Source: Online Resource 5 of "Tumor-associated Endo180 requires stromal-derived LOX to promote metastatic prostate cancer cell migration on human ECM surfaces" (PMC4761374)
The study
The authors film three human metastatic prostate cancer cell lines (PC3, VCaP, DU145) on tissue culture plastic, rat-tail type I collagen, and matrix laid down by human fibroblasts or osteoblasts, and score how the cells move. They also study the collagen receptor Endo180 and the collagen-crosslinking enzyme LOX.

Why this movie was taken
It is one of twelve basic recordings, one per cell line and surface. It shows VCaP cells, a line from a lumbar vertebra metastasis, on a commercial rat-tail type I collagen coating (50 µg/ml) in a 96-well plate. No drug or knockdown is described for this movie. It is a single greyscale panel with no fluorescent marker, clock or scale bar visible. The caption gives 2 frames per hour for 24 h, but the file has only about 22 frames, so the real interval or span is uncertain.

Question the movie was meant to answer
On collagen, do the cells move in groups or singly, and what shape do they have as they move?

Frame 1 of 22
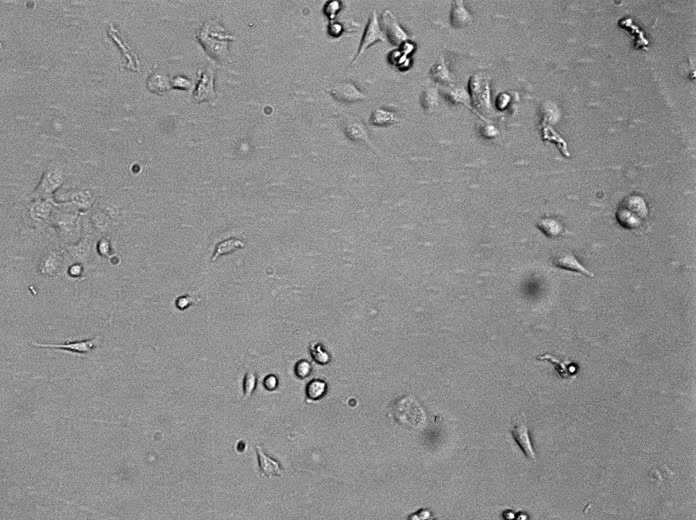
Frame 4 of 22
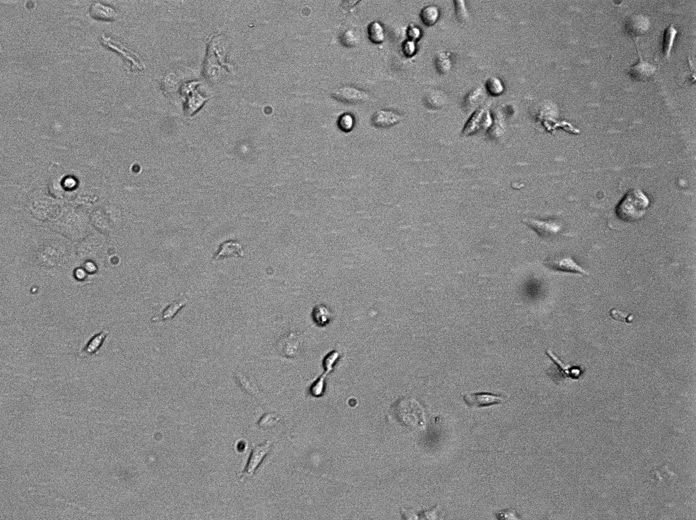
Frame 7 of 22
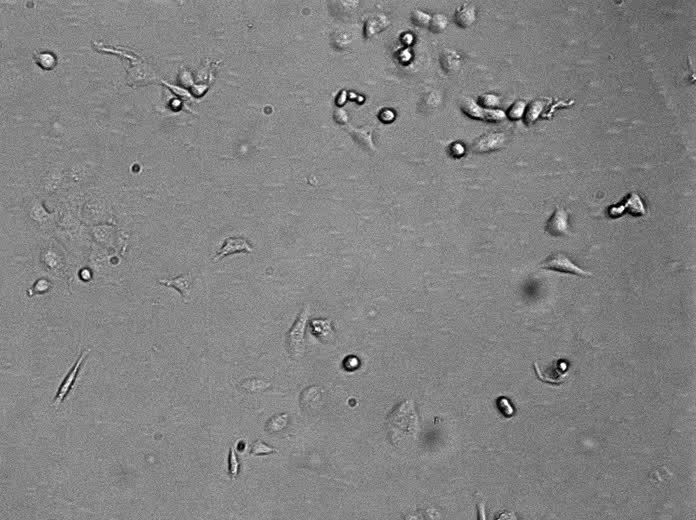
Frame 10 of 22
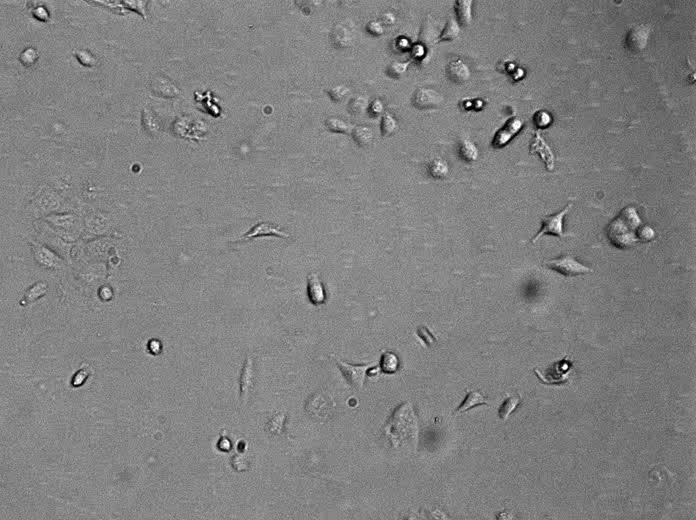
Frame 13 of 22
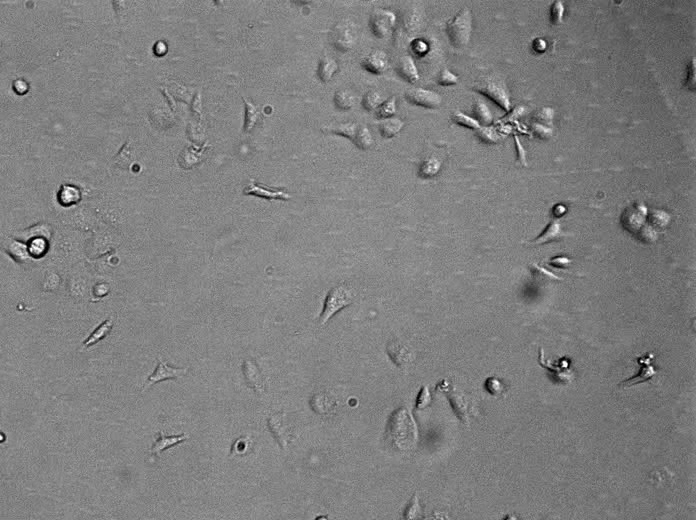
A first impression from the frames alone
A rounded pair becomes about four lobes almost at once and stays sealed together. Seen: in frames 1-5 two bodies share one round outline, with one apparently set into the other. The mass elongates (6), becomes crumpled and refractile (7), shows a ring-like inner contour (8), then re-spreads as about four lobes (9). None leaves through frame 22. My notes favoured two partners dividing together. Other readings are a cell-in-cell (entotic) pair, a binucleate or polyploid cell dividing into several products, or hidden cells coming into view. Near-simultaneous division of two joined cells would suggest sisters or a shared cytoplasm, and failure to separate would fit strong cadherin junctions or incomplete abscission.

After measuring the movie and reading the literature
Two touching cancer cells probably divide nearly together
In one clump, two touching cells most likely divided within one to three film frames of each other to give about four cells that stayed in contact; pairs on plain plastic also divide close in time, as sister cells are known to do, though most of those then loosen.

What cannot be shown comes first: the film has no nuclear or membrane marker, catches no clean pair of mitotic balls in this clump, and does not show the birth of the two cells. This is one event.

Near the right edge, two rounded VCaP cells share one outline. In frame 5 they lie side by side, each with a nucleus-like ring. They become a bar in frame 6, compact and refractile in 7 and 8, and re-spread as four lobes in 9. The first reader's sequence is confirmed. The outline is 1,298-1,576 px through frame 8, about 2,050-2,130 px in 9 and 2,431-2,508 px at the end; strong-contrast pixels peak in frame 7 and collapse in 9. A typical object is 640-760 px, so two cells become three or four. No stage jump, splice or newcomer explains it. Contrast also rises in frames 11 and 16 without new lobes, so it counts only together with lobe number and area.

The best explanation is two ordinary divisions within one to three frames, inferred at about 80%. I tested this on the same line on plastic. Of eight pairs followed, three divided in both partners within about three frames and a fourth probably did; four did not. Pair A shows the step missing here: two bright balls, then about four bodies. Two separate neighbours in this movie also round together in frame 11. Close timing therefore needs neither collagen nor shared cytoplasm. Staying together is less general: only pair A of those three or four stayed compact. Its cause here is untested.

Timing must be read cautiously. A plastic cell born around frames 4-7 divides again in 21. At 30 minutes per frame that is 7-9 hours, so the interval is probably an hour or more. 'Almost at once' means hours, within what sister cells show: mean difference 2.3 h, r = 0.85 in leukaemia cells, and 0.73 in colon cancer cells.

Entosis is unlikely, because the inset look in frames 2-3 resolves into neighbours. A binucleate or bridged pair, or extra cells already packed in, is not excluded. 'Sealed' overstates the ending: one cell hangs by a neck in frame 20, though none leaves.

The source passages I read do not discuss paired division; Fig. 2a prints what looks like frame 8 with this pair unlabelled. The event is real but ordinary. Only the cell line and surface are left as new.

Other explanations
1. Binucleate or polyploid cell, or bridged sisters with shared cytoplasm: about 7%. For: shared outline in frames 1-4. Against: a dividing line separates two bodies in frame 5 and the starting area is about two ordinary cells. Not excluded without a membrane label.
2. Three or four cells already present and unpacked, or a hidden cell: about 7%. For: two bright spots in the lower body in frames 1-2, lumpy frame 4, no mitotic balls. Against: two bodies in 5 and a step in area and contrast across 7-9.
3. Only one cell divided plus a fold or bleb: about 3%. Four lobes are clear in 9-11.
4. Cell-in-cell (entotic) pair: about 2%. For: inset look in 2-3. Against: side by side in 5, no vacuole or dying inner cell.
5. Splice, drift or focus artefact: under 1%.
Separate question, cause of staying together: incomplete abscission, strong cadherin adhesion or simply too little time cannot be told apart. Plastic pair A stays compact, pairs B and F loosen.

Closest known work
Nearest: PMC6303304 (opened passages): leukaemia cells in micro-trenches; sister cycle durations r = 0.85, mean difference 2.3 h, mean cycle 19.7 h. Same: near-synchronous sister division. Differs: non-adherent line, fully traced lineages.
PMC6299096 (opened passages): colon cancer line, sister intermitotic-time correlation 0.73 (80 pairs).
PMC7018508 (opened passages): neuroblastoma and mouse ES lineages; cycle lengths similar in sisters.
PMC13473582 (opened passages): marrow stromal colonies with synchronized early divisions; says sister correlations are reported since the 1950s.
PMC5505699 (opened passages): mitosis-driven entosis; there a dividing cell or daughter enters a neighbour, here cells come to lie side by side.
PMC5624876 and PMC9957731 seen as search hits only.
What is left as new: only the cell line and surface; no paper on paired division in VCaP turned up in two searches.

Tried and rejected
Splice, drift or focus jump at 8-9: rejected. Phase-correlation shifts gave spurious large values in several pairs and were not used. Immigration: not seen. Collagen-specific effect: rejected, plastic pairs do the same. Refractility as proof of mitosis alone: rejected (frames 11 and 16 of the target; non-dividing plastic pair C stays high and flat, 108-200 px). Area step as a general signature: rejected, plastic pair A rises only gradually (about 1,050 to 1,200 px). 'Pairs of this line usually stay together after dividing': rejected, only A of 3-4 did so.

